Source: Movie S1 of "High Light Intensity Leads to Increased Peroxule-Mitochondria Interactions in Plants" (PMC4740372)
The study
The authors use live confocal imaging of Arabidopsis thaliana seedlings carrying fluorescent organelle markers to examine how peroxisomes, mitochondria and chloroplasts behave under different light conditions, including short exposures to high light.

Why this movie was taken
It shows the low-light condition, for comparison with cells given high light. It is a single view of part of one cell from a seedling grown in low light (60 µmol m−2 s−1). The line is double transgenic and, as cited in the text, non-mutant; the exact tissue is not stated for this movie. Mitochondria carry mitoGFP (green). Peroxisomes carry YFP-PTS1, which is picked up in both the green and red channels and so appears yellow to orange. Chloroplasts are seen by chlorophyll autofluorescence, false-coloured blue. The sequence covers about 2 min; the frame interval is not stated and no clock is visible. Scale bar 5 µm.

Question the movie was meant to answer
In a low-light-grown cell, how do chloroplasts, mitochondria and peroxisomes move, and how are they positioned relative to one another over time?

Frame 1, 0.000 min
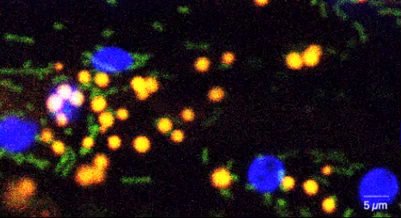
In this cell, three organelles share what is probably a thin layer of cytoplasm pressed against the wall by a large vacuole. Chloroplasts fix carbon, and when Rubisco takes oxygen instead of CO2, photorespiration salvages the product by passing glycolate to peroxisomes, glycine to mitochondria, and then serine and glycerate back. Work in other plant cells shows that myosin XI motors on actin carry peroxisomes and mitochondria, while chloroplasts move more slowly. In Arabidopsis, peroxisomes under oxidative stress can extend thin tubules called peroxules. This low-light cell gives the baseline for comparison with high light.

The peroxisomes, marked by imported YFP-PTS1, are round and extend no obvious peroxules, consistent with an unstressed state. Many gather loosely among the chloroplasts at one side of the view, and several overlap a single chloroplast, but others lie in open cytoplasm, so contact is common without being universal. Their bright signal may exaggerate their size. The mitochondria, marked by mitoGFP, are mostly separate dots and short rods, with some longer ones; several sit at chloroplast margins, and a few flank the bright peroxisome in the close-up. One frame cannot distinguish tethering from passing encounters or overlap in depth; that needs the movement to come.

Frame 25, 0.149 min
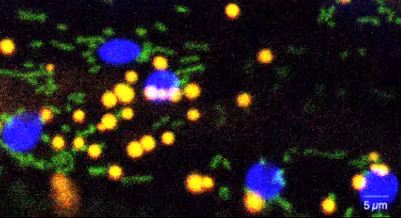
Cytoplasmic streaming is carrying some organelles fast while their neighbours stay almost still. The chloroplast overlapped by several peroxisomes travels about 20 µm, passing beside the oval chloroplast, while the other chloroplasts shift only slightly. By the label times it averages about 2 µm/s, far faster than the roughly micrometre-per-minute photorelocation known from other work, so it is probably swept along in an actomyosin-driven stream. The earlier remark that chloroplasts move more slowly does not hold for this one.

Its peroxisomes do not stay with it. Those overlapping it at the start probably advance about 12 µm at most and drop behind as a trailing cluster, while others that lay ahead are overtaken and line up along one side. Crowding makes identities uncertain, but the apparent lasting contact looks like an exchange of partners between organelles moving at different speeds, which argues against firm tethering.

Elsewhere, a peroxisome pair races out of view, others exchange one chloroplast neighbour for the next, and one with a small bump barely moves. Several rod-shaped mitochondria also hold position, so streaming is local and most contacts look short-lived. Clear peroxules remain absent.

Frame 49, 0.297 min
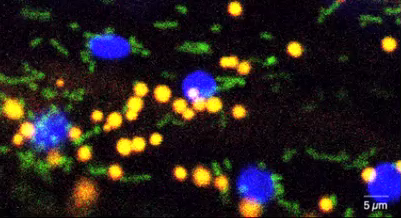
The stream is now sorting organelles that it briefly carries together, so peroxisome-chloroplast contact looks loose. The travelling chloroplast slows to about 0.8 µm/s by the label times, advancing about 7 µm. Its row of overlapping peroxisomes keeps pace at first and then breaks up: one stays over it, some slide along its margin, and another trails behind. The peroxisome on its far side overtakes it, and one farther ahead, if tracked correctly, covers about 25 µm. Shared flow plus weak adhesion fits better than firm tethering, while mitochondria keep pace at the leading edge.

A second chloroplast, at the cluster's other end, has begun moving about 5 µm the same way, gathering peroxisomes; its mottling probably reflects overlapping mitochondria or a change in depth. The oval chloroplast merely sways forward and back.

One large peroxisome signal resolves into two, probably overlapping neighbours separating rather than fission. A brief pointed profile beside them does not persist, so there is still no convincing peroxule. Rod-shaped mitochondria below remain parked, probably anchored.

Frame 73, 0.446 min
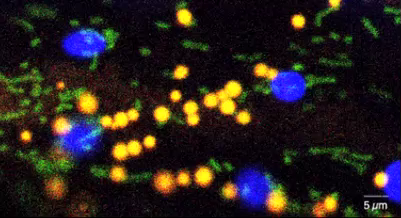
The fast stream has restarted and separated chloroplast from peroxisomes, so their proximity here is mostly transient. The travelling chloroplast covers about 18 µm, surging first and then slowing, averaging about 2 µm/s by the label times. The peroxisomes along its flank advance only about 5 µm and remain bunched without it, so clustering does not require an underlying chloroplast. It catches a small peroxisome group ahead, which overlaps it and then ends up at its trailing edge, probably because they ride different actin tracks or flow layers. Mitochondria surround it through much of this run, but identities are uncertain.

The second chloroplast creeps another 6 µm the same way. The oval one, which I said merely swayed, now drifts about 5 µm in the opposite direction, suggesting adjacent opposing streams. Yet near it, a newly arrived peroxisome rushes in the main direction and then nearly stops, consistent with intermittent myosin-driven transport. A lower peroxisome trio and nearby mitochondria barely move. No convincing peroxules appear.

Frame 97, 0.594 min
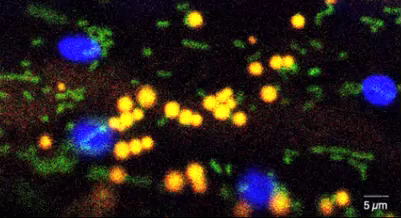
Mitochondria now keep pace with the travelling chloroplast while peroxisomes are left behind, so these associations differ even in one stream. The chloroplast covers another 18 µm or so at a fairly steady 2 µm/s by the label times, with mitochondria at its leading and trailing ends for most of the run. Shared entrainment or loose adhesion could explain this. The peroxisome pair that touched its trailing edge advances only about 3.5 µm, whereas another peroxisome covers about 15 µm, fast and then slower, as expected if each engages actin intermittently.

The second chloroplast creeps about 3 µm as two peroxisomes pass it, travelling some 12–13 µm to join the row ahead. The central cluster also loses one member and probably gains another, so it persists while membership turns over.

Contact can last, however: a peroxisome leaves the view with its chloroplast, and another stays against the lower chloroplast. The branched-looking mitochondrial group remains parked beside the stream. Peroxisomes still show no convincing peroxules.

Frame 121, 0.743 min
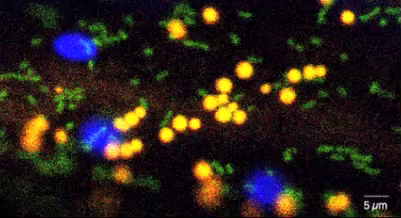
Streaming now acts on individual peroxisomes in bursts, while chloroplasts away from the fast lane creep. The travelling chloroplast leaves the view early. One large peroxisome runs about 20 µm past the row ahead to the central cluster, and a second follows in a late burst, though the two could have swapped identities there. A small one races to the leading row, pauses, then races out. Another emerges at the oval chloroplast's edge and runs about 14–15 µm in roughly 2 s, about 6–7 µm/s by the label times. Such pauses and dashes probably reflect intermittent myosin-actin engagement or passage into faster flow.

The second chloroplast shows longer contact: it advances only about 2 µm while the peroxisome row on one flank slips back about 2 µm, increasing their overlap. The lower chloroplast also keeps its peroxisome over a 2 µm shift. Both persist in slow cytoplasm, so weak shear may explain them without tethers.

An elongated peroxisome body that has just entered is too broad for a peroxule and is probably several overlapping organelles. The branched-looking mitochondria stay parked.

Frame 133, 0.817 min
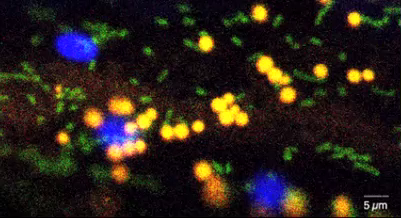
Streaming has brought new peroxisomes to the second chloroplast, so it is now nearly ringed by them. The elongated body resolves into one peroxisome and a close pair, confirming that it was overlapping organelles rather than a peroxule. These cover about 13 and 17 µm and end beside the chloroplast, which advances about 3.5 µm. Its lower peroxisome row hardly moves, so the chloroplast slides across it, while the upper row shifts forward with growing overlap. The ring therefore probably reflects a crowded, slow zone that collects arrivals, though weak adhesion could help.

Peroxisomes also gather without chloroplasts. One appears to leave the central cluster early, dashing about 7 µm and then slowing, to form a chain with a large and a small neighbour. The remaining five tighten but barely travel, while the pair at the head of the leading row speeds away late, about 9 µm overall.

Another peroxisome moves 6–7 µm, then stops against a rod-shaped mitochondrion that hardly shifts, so a lasting contact is possible but unproven. The branched-looking mitochondria stay parked.

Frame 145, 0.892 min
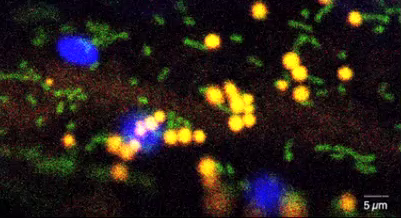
Streaming now carries newcomers past the second chloroplast, breaking up its peroxisome ring. I read that ring as a slow zone collecting arrivals, but three of them probably ran on 22–25 µm, accelerating to join the central cluster of five, which itself shifted only about 3 µm. Their roughly 5 µm/s by the label times fits fast actomyosin transport; in tobacco epidermis, average speeds of individual peroxisomes reach 6.3 µm/s [PMC13012880].

The chloroplast moves forward about 5 µm beneath its remaining peroxisomes: the lower three end up at its trailing side, the upper three advance only about 2 µm, and its front reaches the nearly stationary row ahead. Such sliding argues against firm tethers. Farther along, two large peroxisomes advance about 5 µm while their small neighbour stays behind, and the leading pair leaves the view.

The newcomer with a tapered outline is probably the overlapping pair, not a peroxule. Branched mitochondria remain parked.

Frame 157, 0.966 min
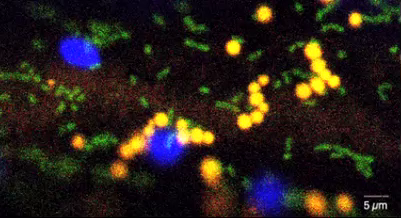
The stream has now passed the newcomers straight through the central peroxisome cluster, so the cluster looks more like a temporary slow zone than a bound assembly. It falls back to five members, while about three peroxisomes appear in the group ahead. If these are the same organelles, they ran 14–15 µm at roughly 6–7 µm/s by the label times, consistent with fast actomyosin transport. The five barely move before a small peroxisome, origin uncertain, makes six.

The second chloroplast advances about 6 µm out from beneath its peroxisomes. Some now line its trailing and upper margins, while the row at its front shifts only about 2 µm, consistent with weak drag or pushing.

Two apparently stable contacts also break: a peroxisome late in the interval moves over 4 µm from the nearly stationary lower chloroplast, which weakens the case for a durable tether, and another leaves a parked rod-shaped mitochondrion. One peroxisome stays against its mitochondrion. No convincing peroxules appear.

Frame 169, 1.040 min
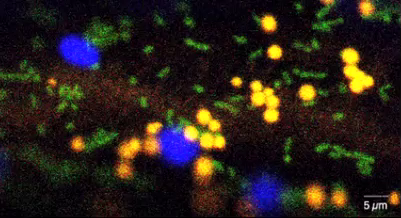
Streaming is now splitting peroxisome groups, with some members moving while others stay, so membership seems to depend on each organelle's own transport engagement or local flow. Five of the leading six advance about 7 µm, faster at first, while the sixth shifts less than 1 µm beside an almost stationary mitochondrion; anchoring or a pause is possible. A rod-shaped mitochondrion lies exposed where the group had been, so the departing peroxisomes did not drag it along.

The central cluster becomes five plus a small peroxisome about 5 µm upstream. If this is the earlier sixth member, it moved against the stream, as an oppositely oriented actin track could allow.

The second chloroplast creeps about 2.5 µm, and the row at its front keeps pace, fitting pushing or shared flow. One peroxisome probably runs 9 µm past it to join them, while others lag behind. A lower peroxisome drifts back until the chloroplast meets it. Another still rests against its rod-shaped mitochondrion. No convincing peroxules appear.

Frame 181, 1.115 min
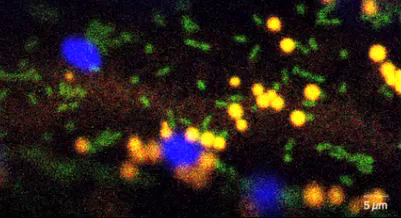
Neighbouring tracks are now running in opposite directions, which supports transport along separately oriented actin bundles rather than one uniform current. A peroxisome leaves the central cluster, advancing about 5.5 µm, while a mitochondrion probably travels a similar distance the other way, so the two end up side by side. That contact comes from converging paths, not evidence of recruitment or tethering.

Two peroxisomes also leave the front of the second chloroplast, slowly and then quickly, about 6 µm in all. Three remain there and the chloroplast creeps only about 1 µm, so pushing cannot explain the departure; intermittent myosin engagement could. Blurred peroxisomes gather at its lower edge, probably at another depth.

In the leading five, the large peroxisome surges about 5 µm and nearly stops, whereas the others accelerate late and begin leaving the view. The sixth still lingers beside its mitochondrion, and the branched mitochondria stay parked. A tapered peroxisome behind the chloroplast could be two overlapping organelles, so no peroxule is convincing.

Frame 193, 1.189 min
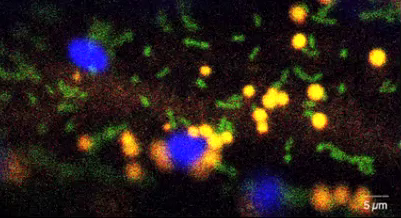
Transport is now pulling the central peroxisome cluster apart in both directions, as expected if neighbouring peroxisomes use separate actin tracks, though no actin marker is present to show them. The small upstream peroxisome runs about 6 µm backward, slowly and then at roughly 2 µm/s by the label times, toward a rod-shaped mitochondrion that hardly moves. A cluster member also slips back about 2 µm while its neighbours edge forward. Meanwhile a peroxisome pair advances about 5 µm and stays together beneath the cluster, through adhesion or a shared track.

The tapered peroxisome behind the second chloroplast separates into a small and a larger one, so it was not a peroxule. The larger probably crosses over the chloroplast to join the row at its front, now four, while the chloroplast creeps about 1 µm.

The oval chloroplast now drifts about 1.5 µm in the main direction, and its small peroxisome keeps pace, consistent with gentle flow or weak contact. The peroxisome chain ahead has left the view; the branched mitochondria stay parked.

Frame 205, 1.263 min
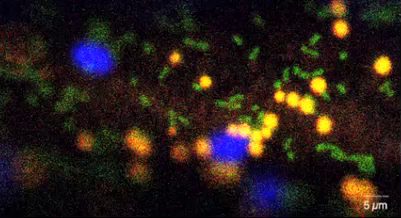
The second chloroplast has been caught up in faster streaming, and this time its peroxisomes go with it. It advances about 9 µm, at roughly 1.3 and then 2.7 µm/s by the label times. The row at its front and upper margin keeps pace, a mitochondrial patch probably goes along, and the group closes on the peroxisome pair ahead. Earlier, the chloroplast slid out from under its peroxisomes, so this could reflect shared flow or pushing as much as adhesion.

Contact differs by position: at the trailing side, an elongated peroxisome signal resolves into two, one staying against the chloroplast and one dropping behind, so it was not a peroxule. A small peroxisome is also left beside nearly stationary mitochondria.

The central cluster keeps pulling apart. Three members string out forward by about 4 µm, while one probably runs 9 µm backward and ends beside a small mitochondrion. The small upstream peroxisome retreats another 7 µm. Both slow after their initial dash, as expected of intermittent myosin transport on oppositely oriented actin.

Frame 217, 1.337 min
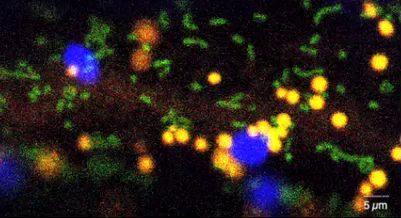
The second chloroplast is slowing, yet its peroxisomes stay with it, as expected when gentler flow puts less shear on weak contacts. It advances about 4 µm, near 1 µm/s by the label times; the front group and a trailing peroxisome nearly keep pace. The blurred patch at its lower edge sharpens into at least two peroxisomes, supporting the earlier depth explanation. Much of the field sharpens too, so some apparent arrivals probably reflect a focus shift.

Behind it, a peroxisome pair covers roughly 8 µm, faster late, and reaches the small peroxisome still parked beside mitochondria.

Opposing traffic continues near the oval chloroplast, which drifts back about 2.5 µm and turns by about 30°, probably because flow pulls unevenly on its sides. The small retreating peroxisome runs another 6–7 µm, touches a stationary mitochondrion, then leaves; it may be the one now overlapping the oval chloroplast. Two out-of-focus peroxisomes move forward 6–7 µm, probably at another depth. The other retreating peroxisome reverses, advancing about 2 µm. No convincing peroxules appear.

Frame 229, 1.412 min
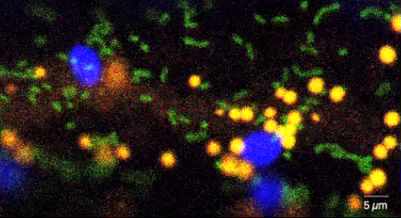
A fast lane now runs alongside the slowing second chloroplast, so organelles a few micrometres apart move at very different rates. The peroxisome pair and the small one parked beside mitochondria probably leave together as a chain, covering about 13 µm at a steady 3 µm/s by the label times. The mitochondria stay behind, so this contact was not a firm tether. The chain's tapered outline resolves into three bodies, not a peroxule. The chloroplast creeps only 2–2.5 µm, and most of its peroxisomes keep pace.

Opposing traffic persists. The small peroxisome overlapping the oval chloroplast probably runs back about 6.5 µm while the chloroplast edges forward, so that contact was brief. Another peroxisome reverses again, retreating about 5 µm to a mitochondrion; both then shift forward about 1 µm, consistent with shared flow or temporary adhesion.

The central cluster loosens further: one member probably advances 4 µm while three barely move. The branched mitochondria remain parked, probably anchored outside the fast lanes.

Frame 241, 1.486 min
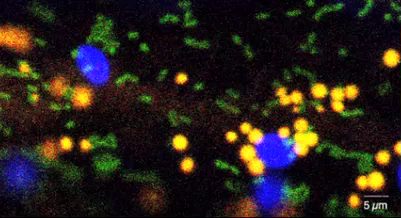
The fast lane now carries the peroxisome chain on without keeping it intact, so travelling together reflects a shared track more than firm binding. The chain advances about 7 µm together; then its two larger members probably run another 12 µm, at about 5 µm/s by the label times, to join the central group's forward end. Its small member covers only about 8 µm in that second step, though crowding makes identities uncertain.

The second chloroplast creeps about 3 µm alongside. Its front peroxisomes advance slightly farther, reaching the parked branched mitochondria, so this contact arises by arrival rather than recruitment. Behind it, two peroxisomes dash about 10–11 µm, while one remains beside its mitochondrial patch.

Opposing traffic persists: a blurred peroxisome near the oval chloroplast probably retreats 7 µm or more, coming into better focus, while the chloroplast moves forward about 1.5 µm. Another peroxisome retreats about 2.5 µm from its mitochondrion, favouring temporary contact there. No convincing peroxules appear.

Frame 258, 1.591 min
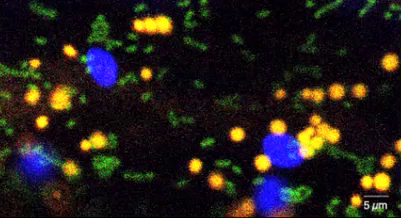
The second chloroplast now keeps its place while its peroxisomes are redistributed around it, so contact persists though partners move along the surface. It creeps about 1.5–2 µm as small peroxisomes from its trailing side probably run along the upper margin into the front group, and a larger one shifts from trailing to upper edge. Such sliding fits transport on actin near the chloroplast better than fixed tethers. The peroxisome behind it closes in by about 12 µm.

A fast lane carries the newly arrived elongated body past the oval chloroplast, about 10 and then 17 µm, reaching about 8 µm/s by the label times. As it comes into focus it resolves into a row of peroxisomes, not a peroxule; one small peroxisome left at the chloroplast's edge may have detached from it.

Opposing traffic continues: a peroxisome retreats about 7 µm while the oval chloroplast advances 2 µm, and two below it slip back 4–5 µm. The central group thins into a line as leading members leave, while the branched mitochondria stay parked.

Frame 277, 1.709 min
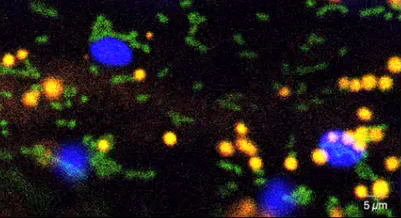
The second chloroplast has picked up speed in the stream, and its peroxisomes largely keep up, so this contact survives faster flow than before. It advances about 11 µm, averaging about 1.3 µm/s by the label times and reaching about 2 µm/s midway. One peroxisome rides along its trailing edge throughout, while the front cluster bunches and increasingly overlaps the chloroplast as it catches up. Adhesion is more plausible for the trailing partner, though shared flow could still explain it. The branched mitochondria ahead barely move, and the thin mitochondrial strand between them and the chloroplast shortens as the gap closes.

An unattached peroxisome just behind probably slips back about 3 µm, then accelerates past, covering about 28 µm at 3 and then more than 5 µm/s, as if it had changed tracks. Others, probably from upstream, assemble behind it.

The oval chloroplast turns back by roughly 45° as the fast peroxisome row leaves the view; its neighbouring mitochondria stay put, so uneven shear probably turned it. A deeper chloroplast moves 7 µm up to parked mitochondria, another contact made by arrival. No convincing peroxules appear.

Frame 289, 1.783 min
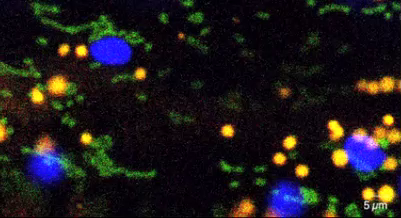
The fast lane is stretching a loose peroxisome group, showing again that its members do not move as a unit. Behind the second chloroplast, an overlapping pair probably runs 10 and then 8 µm, about 4–5 µm/s by the label times, reaching the chloroplast's trailing upper margin, while two below it advance only 3–5 µm. Another member of the group probably races past the chloroplast, about 30 µm at 6–7 µm/s. The pair remains joined, through adhesion or a shared track.

The chloroplast advances about 5 µm with its trailing peroxisome, so that contact still persists. Its front cluster loosens, exposing a mitochondrion, and it runs up to a nearly stationary peroxisome.

Two peroxisomes travel about 11–12 µm to the almost still oval chloroplast, again making contact by arrival. A long mitochondrial strand appears above them; stretching, alignment or a focus shift could explain it. Below, the deeper chloroplast that had come up to parked mitochondria now retreats about 5 µm from them, so opposing flow moves chloroplasts too and breaks this proximity. No convincing peroxules appear.

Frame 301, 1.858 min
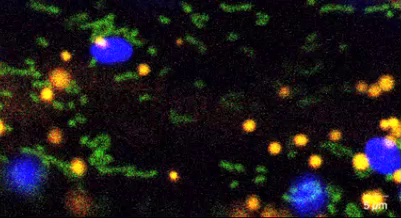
Faster transport now carries the peroxisome pair past the slowing second chloroplast, while the trailing peroxisome stays put on its margin, so partners of one chloroplast differ in how firmly they associate. The chloroplast advances about 4 µm and that trailing partner matches it; the pair covers about 11 µm, near 2.6 µm/s by the label times, and joins the front cluster. Its departure exposes a third, dimmer peroxisome that hardly moves, so part of that apparent grouping was probably overlap in depth. Peroxisomes behind mostly advance 2–4.5 µm.

The two arrivals at the oval chloroplast separate: one probably slides about 6 µm onto it, beside mitochondria, while the other barely moves. The long mitochondrial strand nearby is now in pieces, which favours brief alignment or a focus change over a stable tubule, though fission is possible.

Opposing flow persists, carrying the out-of-focus chloroplast back about 4 µm, apparently without its overlapping peroxisome, while another deeper chloroplast moves forward about 4.5 µm with mitochondria at its edge. No convincing peroxules appear.

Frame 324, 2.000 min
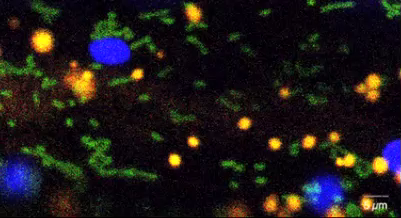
Streaming again breaks contacts in some places while preserving others, so in this low-light cell proximity depends largely on local flow and individual transport. The oval chloroplast hardly moves as its overlapping peroxisome departs, probably along the lane above. Another peroxisome then covers about 18 µm to that chloroplast's mitochondria and about 15 µm beyond, while a large neighbour advances only about 5 µm. Below, peroxisomes crowd into a rearranging cluster, overlapping in depth.

A small peroxisome probably runs 30 µm at 6–7 µm/s by the label times, slows beside the deeper chloroplast and joins another peroxisome. Two more pass parked mitochondria, one overtaking the other.

Some partners stay together: the second chloroplast's trailing peroxisome advances with it by about 4 µm, and a peroxisome shifts back about 1.5 µm with a rod-shaped mitochondrion. Tethering is plausible for both, though slow shared flow would look the same. The deeper chloroplast also keeps its mitochondria over about 3.5 µm. No convincing peroxules appear.

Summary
Actomyosin-driven streaming probably moves organelles through this cell's thin cytoplasm, with fast lanes beside slow zones. At 0.000 min, peroxisomes crowd among chloroplasts, several overlapping one of them. By 0.594 min that chloroplast has travelled about 63 µm, averaging nearly 2 µm/s by the label times with one surge near 3.6 µm/s; it overtakes its peroxisomes, exchanging partners and then leaving them behind, while mitochondria keep pace later in the run. Around 0.82 min peroxisomes nearly ring a second chloroplast, which then slides out from beneath many of them. From 0.966 to 1.19 min peroxisome groups exchange members and split, some moving against the main traffic. From 1.26 min the second chloroplast moves faster and keeps more partners; by 2.000 min it has travelled about 60 µm since 0.743 min, reaching the edge of view with a peroxisome at its trailing side. The oval chloroplast sways with little net travel and turns by about 60° and back, and many mitochondria stay parked. Peroxisomes remain rounded, without convincing peroxules, consistent with low stress in this low-light baseline.

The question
The movie answers this partly. Movement is clear: peroxisomes alternate pauses with dashes of roughly 5–8 µm/s, chloroplasts range from nearly still to about 2 µm/s with a brief surge above 3 µm/s, and many mitochondria remain parked while others travel (0.353, 0.594, 0.966, 1.591 min). Positioning is dynamic: peroxisomes meet chloroplasts and mitochondria often, but many contacts form by arrival and break within seconds (0.149, 0.446, 0.892, 1.412 min). A few last longer, notably the second chloroplast's trailing peroxisome (1.591–2.000 min). In the same study's high-light clip (Movie S2), three peroxisomes stay on one plastid for about 7.5 min, a contrast worth testing. Tethering cannot be separated from shared flow or depth overlap in one optical plane. Speeds are approximate because the frame interval is unstated; the file holds only about 54 distinct images, roughly 2 s apart by the label times, so fast identities are uncertain. One cell cannot establish a light effect.

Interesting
1. Peroxisomes reverse direction and pass neighbours moving the other way (1.115–1.412 min). This could mean oppositely oriented actin tracks lie micrometres apart. I am fairly confident of the opposing motion, less so of individual identities. Test: faster imaging with an actin marker, plus latrunculin B or myosin XI mutants.

2. Partners of one chloroplast behave differently: several slide along its surface while one stays at its trailing edge through faster flow, over about 23 µm (1.591–2.000 min). This could reflect a tethered subset or sheltered flow. In other work, peroxisomes beside chloroplasts are harder to move with optical tweezers than free ones, which indicates tethering [PMC4809892]. Confidence is moderate for the persistence, low for tethering here. Test: optical-tweezer pulling and three-dimensional tracking of contact lifetimes against local speed.

3. Some mitochondria, including a branched-looking group, stay put beside a fast lane through at least 1.486 min. They may be anchored to cortical ER or actin, or lie outside the flow. I am confident they stayed, unsure why. Test: co-image ER and actin, then depolymerise actin and photobleach mitoGFP to test connectivity.

